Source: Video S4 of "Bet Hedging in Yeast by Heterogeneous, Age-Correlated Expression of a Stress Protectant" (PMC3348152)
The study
The authors use high-throughput time-lapse microscopy to follow growth, protein expression and stress outcome in many isogenic Saccharomyces cerevisiae microcolonies, each founded by one or a few cells plated at low density on concanavalin A-coated glass in liquid synthetic complete medium at 30 °C.

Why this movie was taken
It shows one whole field from the heat-shock assay. The haploid cells carry GFP fused to Tsl1, a regulator of trehalose synthesis, at its own locus; brighter signal means more Tsl1-GFP. Left panel: bright-field. Right panel: GFP fluorescence of the same field, shown in grey. Cells were kept in logarithmic growth for at least 24 h beforehand, filmed for 5 h, heat shocked off the microscope (70 min at 60 °C), then filmed for another 13 h. Removing and replacing the plate can shift positions slightly. Images in this assay are normally hourly, with a 10× objective; no clock or scale bar is visible in the first and last frames, and the exact timing of each of the 22 frames is not given.

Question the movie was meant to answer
How do individual microcolonies behave before and after heat shock, and is there any relation to their earlier growth or Tsl1-GFP signal?

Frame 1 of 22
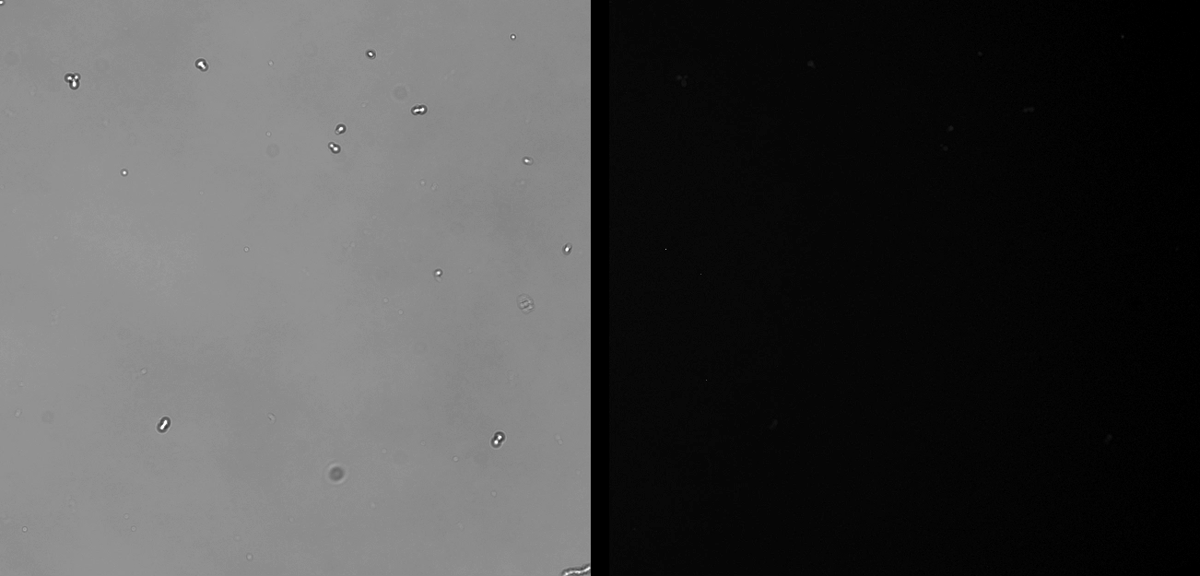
Each founder cell here is starting its own clonal microcolony, and most are probably in the division cycle. About a dozen cells or small groups are scattered across the glass, several of them as mother-bud pairs and one as a cluster of three or four cell bodies. A single frame cannot give growth rates, and some of the smallest refractile bodies may be debris rather than cells.

Budding yeast fermenting glucose normally keep Ras/PKA signalling high, which favours growth and holds the stress transcription factors Msn2/4 out of the nucleus. When that signalling falls, Msn2/4 switch on genes including *TSL1*. Tsl1 is a regulatory subunit of the complex in which Tps1 and Tps2 make trehalose, a sugar known from other work to help protect proteins and membranes from heat. Tsl1-GFP therefore reports investment in this pathway, not trehalose itself.

That investment is low now: Tsl1-GFP is barely above background in the larger cells and pairs, as expected in log phase. The close-up hints at differences, with one small founder slightly brighter than the budded group beside it, but signals this weak do not support a ranking. The experiment asks whether each lineage's growth and Tsl1 level before a normally lethal heat shock relate to its fate afterward.

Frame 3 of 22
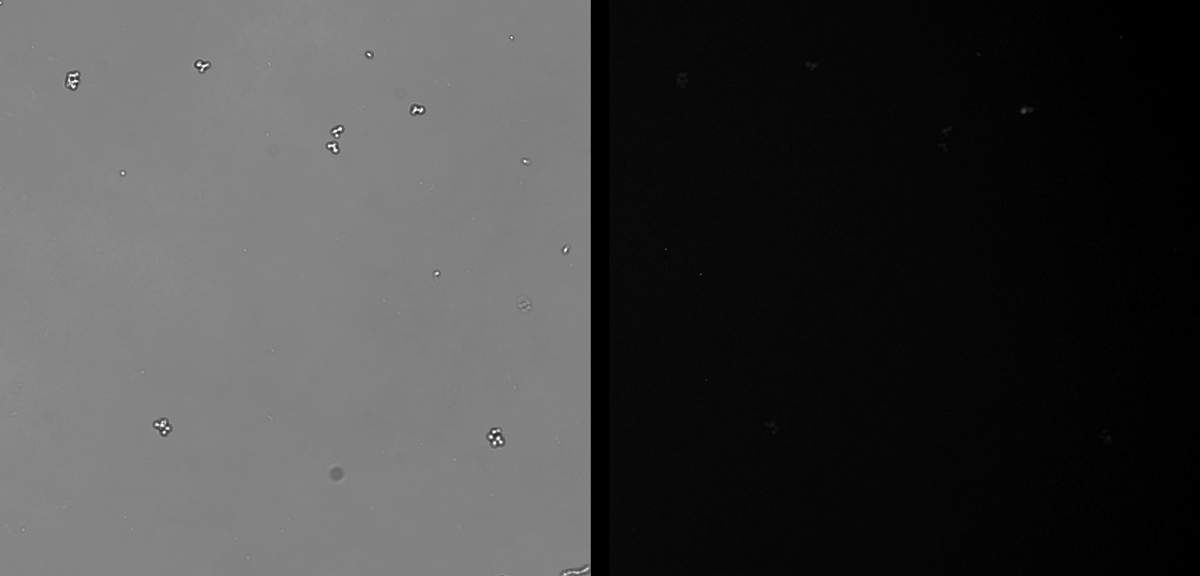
The microcolonies are already diverging in both division and stress-gene expression, although they share the same medium. Most founders are budding: the two pairs far below the main cluster of founders have grown from two cell bodies to about four to six, and the two close neighbours now have about three each. At roughly hourly imaging, that fits ordinary log-phase cycling, and their Tsl1-GFP remains near background.

One pair behaves differently. It widens by only about a quarter, probably as the brighter cell starts a slow bud on its flank, while its Tsl1-GFP rises over both intervals until it is the brightest group in the field, with one cell clearly brighter than its partner. Probably its PKA signalling has dropped and Msn2/4 are driving *TSL1*; in other work Msn2 in particular is needed for such cell-to-cell differences in Tsl1 (PMC6241136). Slower dilution by growth would add to the rise. Damage or ageing in the brighter cell could underlie both, but its age is unknown.

Several small single bodies have not budded, which strengthens the suspicion that they are debris, or else non-dividing cells.

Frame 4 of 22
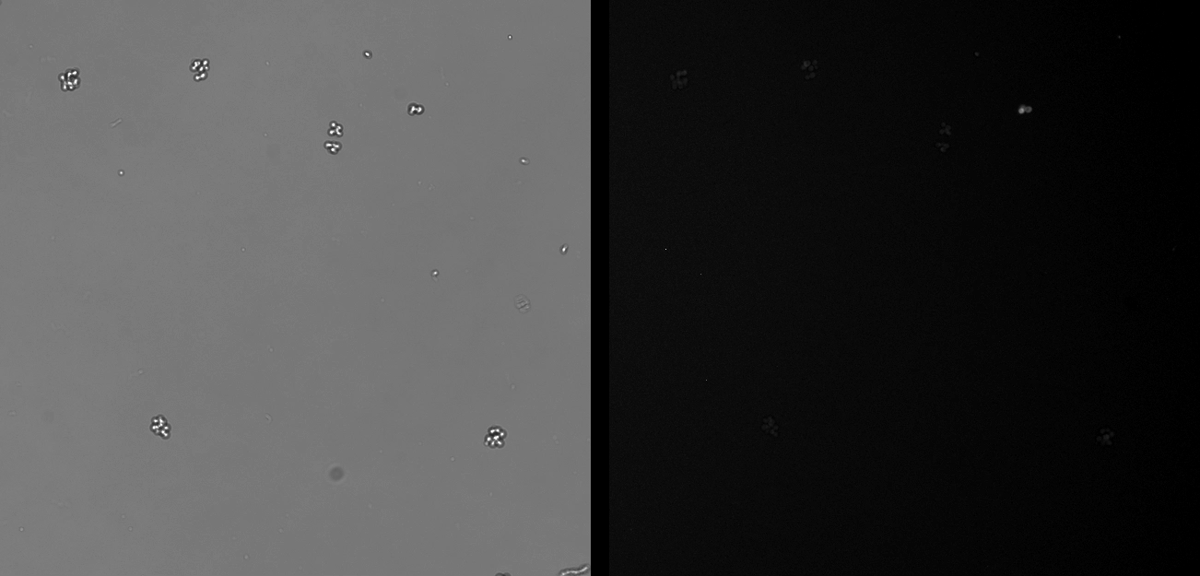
The slow pair keeps accumulating Tsl1-GFP while budding very slowly, so the split between stress-gene expression and proliferation is widening. Its total signal roughly doubles, even allowing for a brighter exposure, while its outline hardly grows. A dimmer third body now shows on the flank of the brighter cell, probably a slow bud, and that cell remains brighter than its partner. Reduced dilution can help a protein accumulate but cannot by itself increase the total amount, so the group is probably still making Tsl1, consistent with sustained Msn2/4 activity. Both original cells being above the other colonies suggests a state shared or inherited by the two, though autofluorescence from a failing cell cannot be excluded.

The other lineages keep cycling with Tsl1-GFP near background. The colony at the upper centre goes from about three or four cell bodies to seven or eight, roughly a doubling, while the two close neighbours gain at most about one each. Those neighbours show no matching Tsl1 rise, so modest differences in growth do not visibly track Tsl1 here. Counts this small also depend on when each bud becomes visible.

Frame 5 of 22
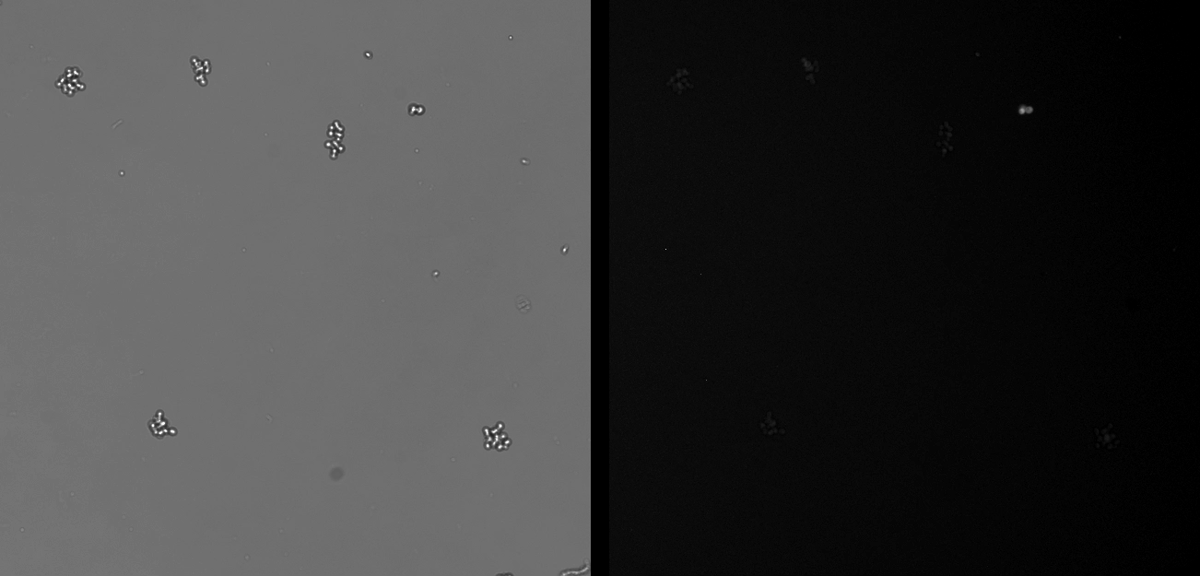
The proliferating lineages are still in log-phase growth, and budding is now joining two of them. The upper-left and lower-right colonies expand most, each by about half, to roughly a dozen visible cell bodies, and the lower-left colony pushes new buds out from its edge. The two close neighbours have grown into contact and form one elongated group of about ten bodies. If they came from separate founders, this is now a mixed colony, and its later fate cannot easily be assigned to either lineage. Their steady budding also suggests that the small gain noted earlier reflected bud timing more than truly slow growth.

Tsl1-GFP stays near background in most cells of these colonies, as expected if PKA signalling remains high and growth dilutes what little they make.

The slow group, two bright cells with a dimmer third body, still accumulates Tsl1-GFP: its total rises by roughly 40%, although the exposure is no brighter. Synthesis therefore still outpaces turnover and dilution in cells that scarcely grow. The small single bodies still have not budded.

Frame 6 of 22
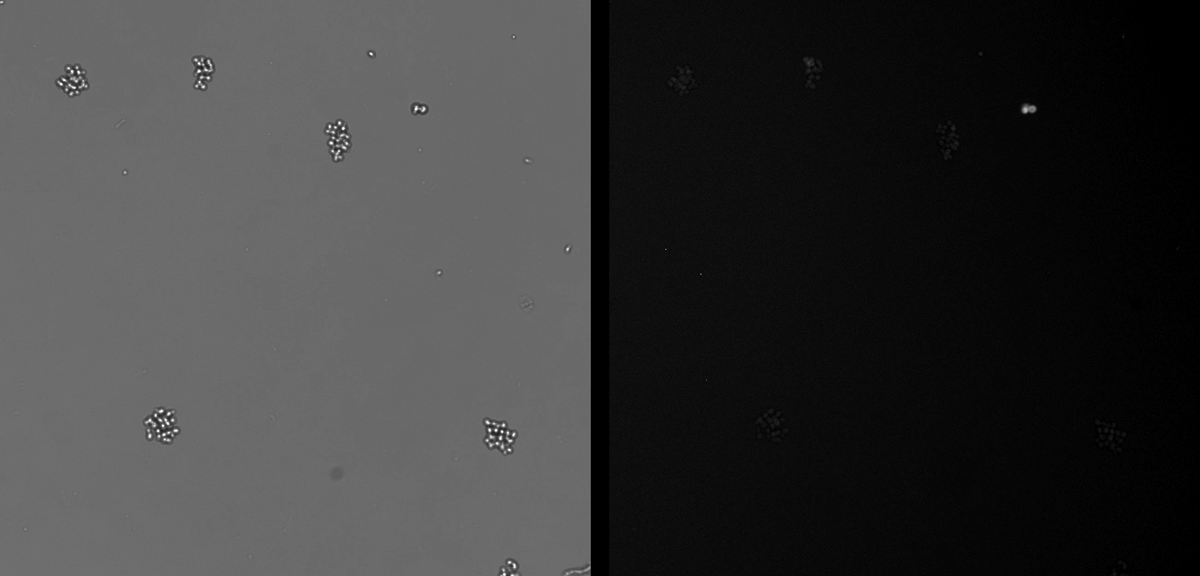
The fast lineages are still in log-phase growth, so nothing suggests that the heat shock has happened yet. The lower-left colony gains most, from about ten visible cell bodies to about twenty, though some may have been stacked before. The merged and lower-right colonies also fill out, and part of another colony is now visible at the bottom edge. Tsl1-GFP stays near background in these colonies, fitting continued PKA-driven growth.

The upper-centre colony adds about four bodies and spreads by some 40%, much like its neighbours. Even so, two or three cells at its top edge carry more Tsl1-GFP than their relatives, as they did in the previous two frames. A milder stress-gene state may therefore be confined to part of one normally growing clone, perhaps an older founder and its neighbour, though cell overlap could also raise this faint signal.

The slow group is still two bright cells and a dimmer third body, having enlarged only about 1.5-fold since filming began. Its signal remains by far the highest and has risen again, by perhaps a fifth. It probably enters the heat shock as the lineage most invested in the trehalose pathway.

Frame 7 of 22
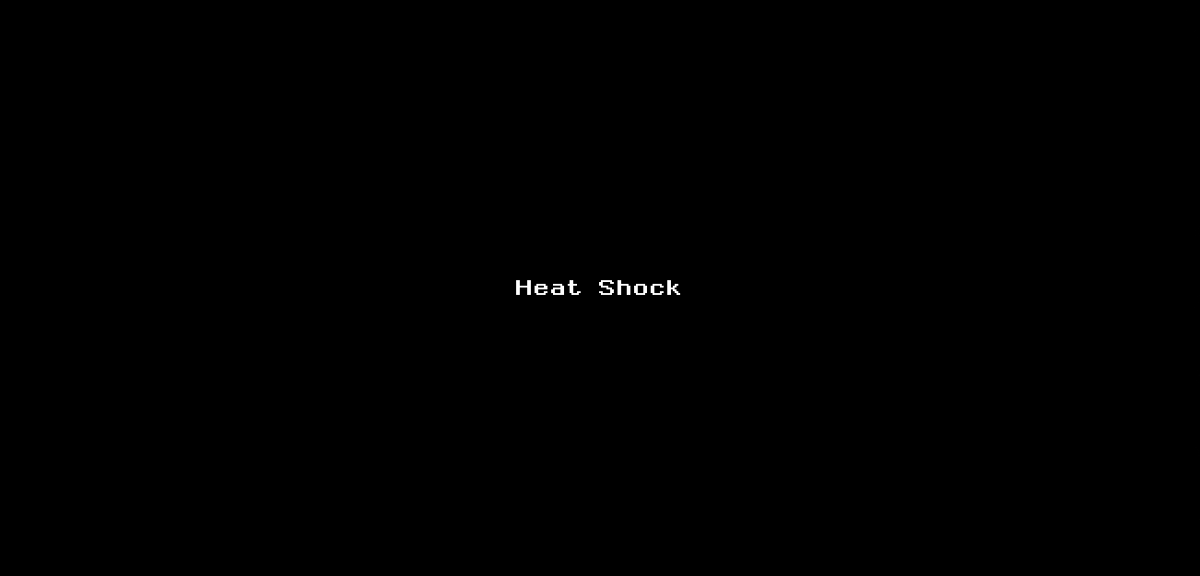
The cells are now going through the heat shock off the microscope, so this title card shows nothing of their response. It confirms that frame 6 is the last view before the shock. Six roughly hourly frames also fit the stated 5 h of growth.

From other work, severe heat unfolds and aggregates yeast proteins, makes membranes leaky and soon stops translation. At 60 °C, cells probably have little time to build new defences, except perhaps while the plate warms. Survival should therefore depend largely on what each cell already holds, such as trehalose and chaperones like Hsp104, which helps recover aggregated proteins afterward.

The lineages enter this test in different states: the slow pair has high Tsl1-GFP, the upper-centre colony has one or two slightly raised cells, and the fast colonies are near background. Renewed budding will be the clearest sign of survival; fluorescence alone could mislead, because dying cells can become autofluorescent.

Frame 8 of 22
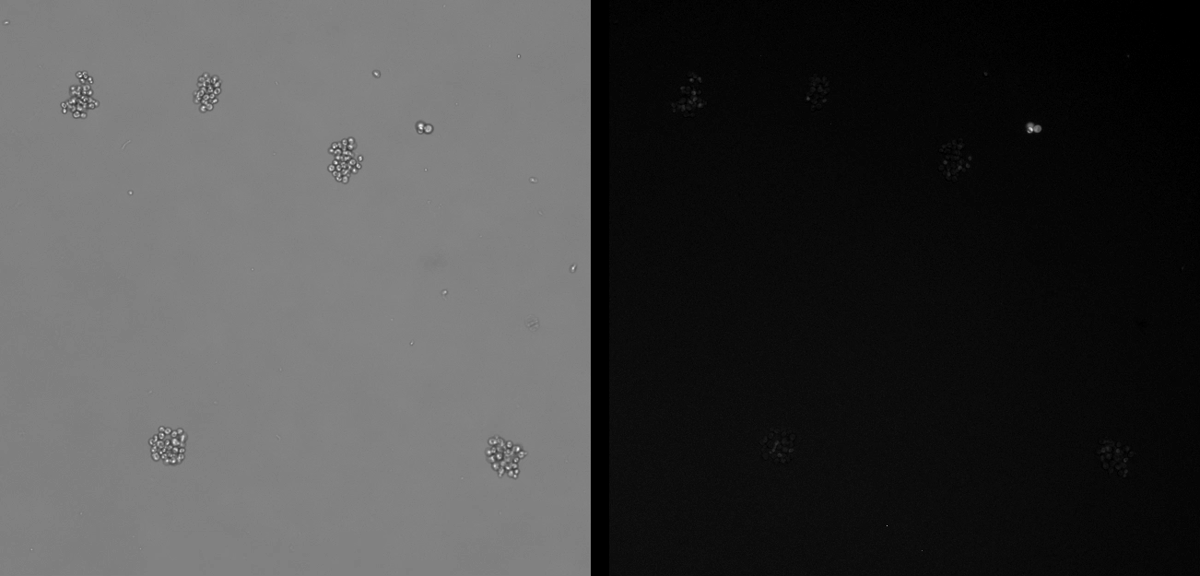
The colonies have come through the shock physically intact, but intact cells are not necessarily living ones. Each dividing colony now holds roughly 20 to 35 bodies, more than in frame 6, so these cells probably kept budding between that view and the lethal heat, since growth at 60 °C is implausible. Heat-killed yeast often keep their shape because the cell wall remains.

Faint, uneven signal now marks individual cells in these colonies. Some may have made Tsl1 as the plate warmed, but heat-induced autofluorescence is an equally good explanation. In the upper-centre colony, the cells at the top edge that carried extra Tsl1-GFP before the shock no longer stand out, so their modest store was probably lost or damaged.

The slow group is still by far the brightest, with about the same total signal as before, so its Tsl1-GFP appears to have carried through the shock. Its three bodies now resolve: a small, very bright one with a crescent-like interior, a dimmer one beside it, and a rounder partner. The crescent pattern suggests protein redistributed inside a damaged cell; the dimmer body fits the slow bud already present before the shock. Nothing here is regrowth yet.

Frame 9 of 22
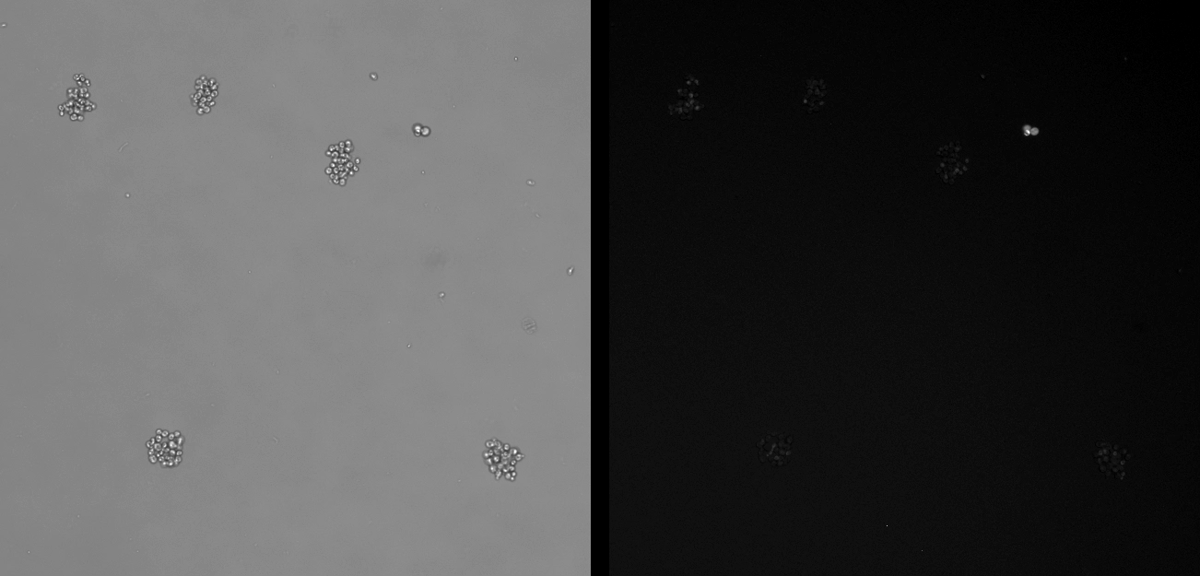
Growth has stopped in every colony. In the lower-right colony the same cell bodies sit in the same arrangement, and even the small buds at its edge have not enlarged. Before the shock, these lineages visibly added cells in a roughly hourly interval, so this is a real arrest, not just slow cycling.

The arrest does not yet separate dead cells from survivors. In other work, surviving yeast pause after severe heat while Hsp104 and Hsp70 recover aggregated proteins and translation restarts; dead cells simply keep their walls and look much the same.

The slow pair has not budded either. Its small, very bright part shows no clear growth, which weakens the bud explanation for now. Its signal stays far above the others, while the faint speckling in the fast colonies is essentially unchanged, giving no sign of a new wave of Tsl1 synthesis. Because GFP tolerates heat well, the pair's persistent signal probably reflects protein made beforehand and is not proof of life.

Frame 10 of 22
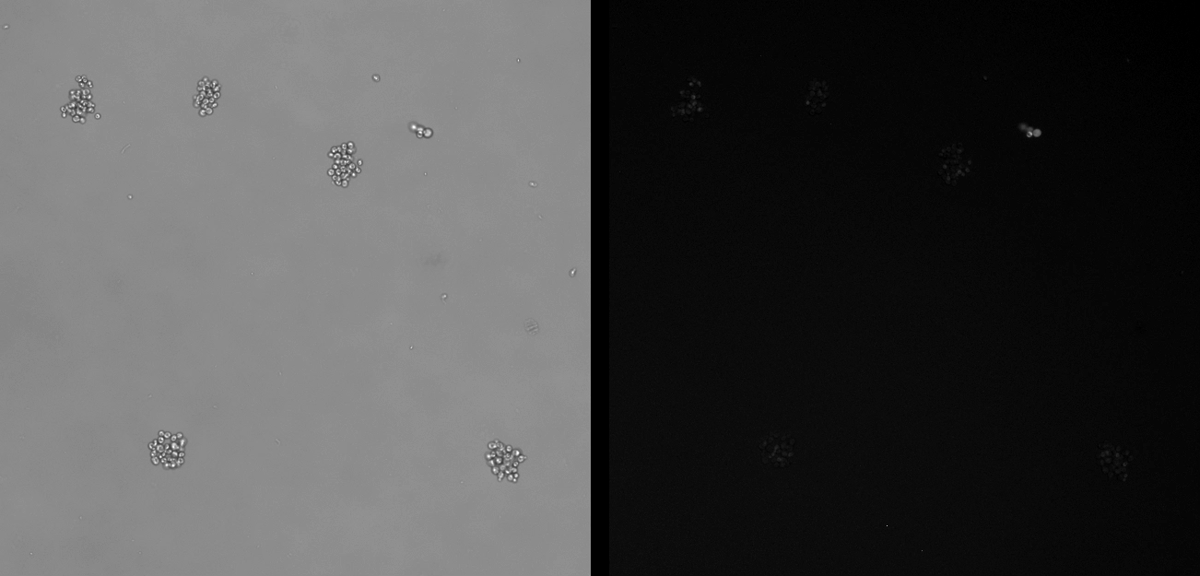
The slow, high-Tsl1 group is the first to change after the shock, and it has most likely begun to bud. Its three earlier bodies, the small crescent-marked cell, the dimmer one and the round partner, keep their arrangement, and a fourth body now extends from the dimmer one. Cells rolling apart would not leave the other three in place, although a body hidden beneath them could have slipped out. The new body is dim, as expected of a bud built from fresh cytoplasm. If so, the resuming cell is probably the group's dimmer member, not its brightest.

The group's total signal falls only in step with the arrested colonies, so most of the drop reflects weaker illumination rather than loss of Tsl1. The crescent-marked cell falls further than that, which suggests it may be losing protein.

The fast-growing colonies remain arrested, with the same cell arrangement and speckled signal. One small body now sits slightly off the edge of the upper-left colony where an edge cell has gone, so it is a loosened cell rather than a new bud. These cells could still be repairing or already dead.

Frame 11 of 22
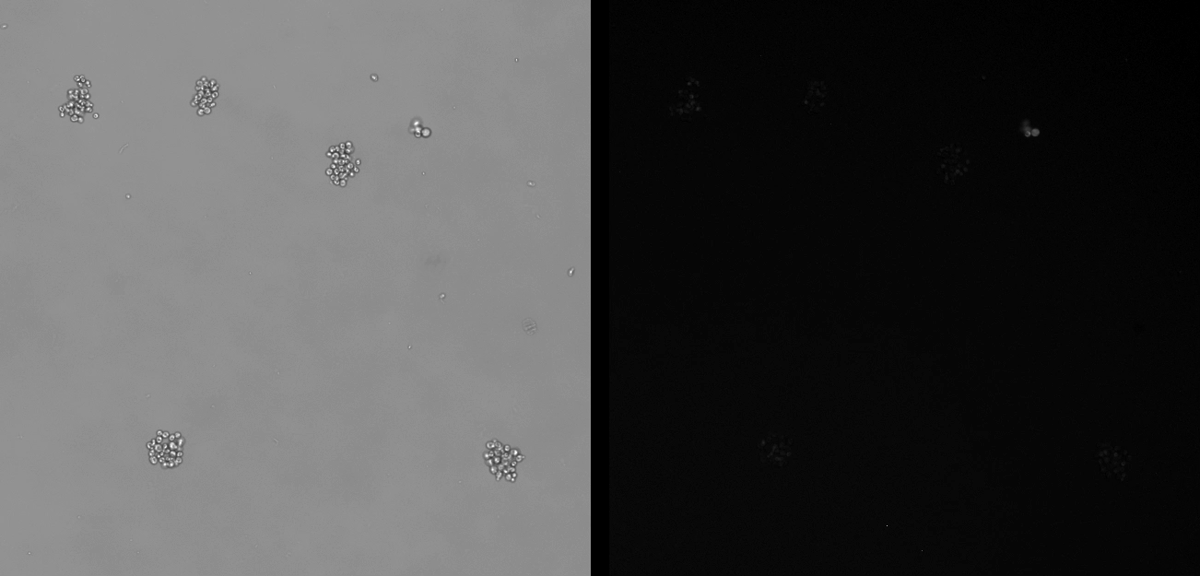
The high-Tsl1 group is still the only one changing. It now has about five bodies: the crescent-marked cell, the dimmer body and the round partner still hold their places, the body that appeared last has swung round beside the dimmer one, and a small new body shows next to it. A second addition around three fixed cells favours renewed budding over cells rolling past one another. Both new bodies carry little Tsl1-GFP, and neither arises visibly from the round cell or the crescent-marked cell.

The group's signal is lower, but background and the other colonies have dimmed at least as much, so the drop cannot be read as dilution or loss of Tsl1. The round cell is now the brightest, because the crescent-marked cell has faded below it.

The formerly fast colonies remain fully arrested, with even small edge buds unchanged. The body beside the upper-left colony has not enlarged, as expected of a loosened cell. Longer arrest makes death in these colonies more probable, although slow repair is not excluded.

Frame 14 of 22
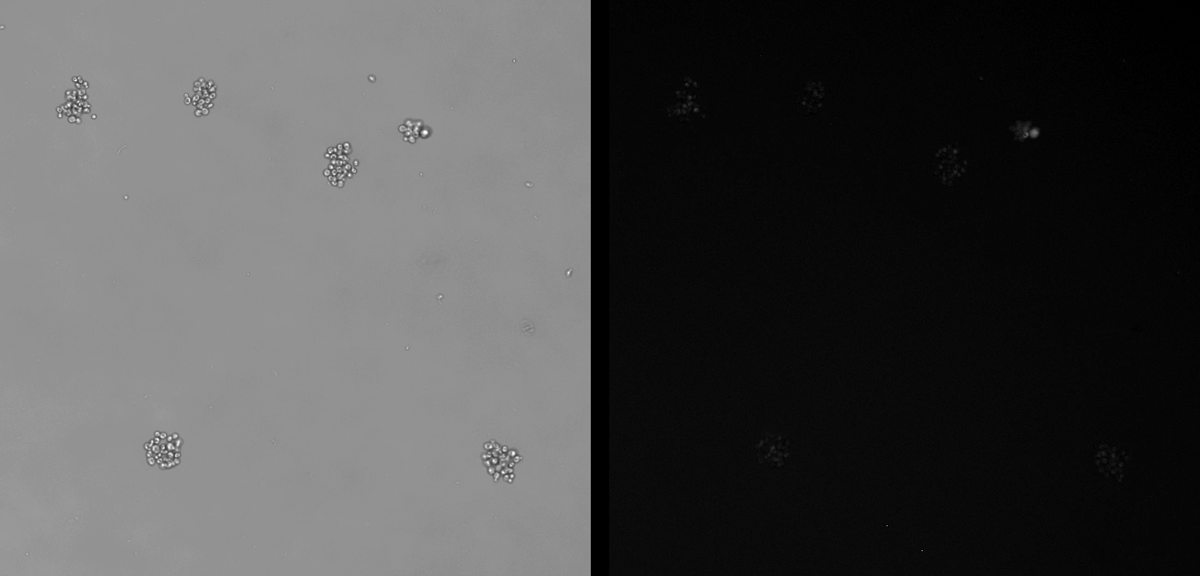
The high-Tsl1 lineage has survived and re-entered division. It grows from about five cell bodies to about ten, adding only a little at first and then more in each of the last two intervals. Rolling cells cannot explain so many new bodies, so the renewed-budding reading is now secure. The lineage that barely grew before the shock is thus the only one growing after it.

The cells differ within this group. The large, brightest cell stays rounded at the edge with no clear bud, and the small crescent-marked cell beside it has not budded either; new, dimmer bodies accumulate around the group's dimmer third member. That member, probably the bud formed slowly before the shock, is the likely founder of the new growth. The dividing cells probably dilute inherited Tsl1-GFP into new cytoplasm as PKA signalling recovers. The two bright cells may be old, damaged or dead, so peak signal alone does not mark the proliferating cell.

The formerly fast colonies add no cells, making death increasingly likely; in the upper-centre colony a couple of edge cells merely swing outward. One surviving lineage fits protection by a slow, stress-prepared state, but cannot show that Tsl1 caused it.

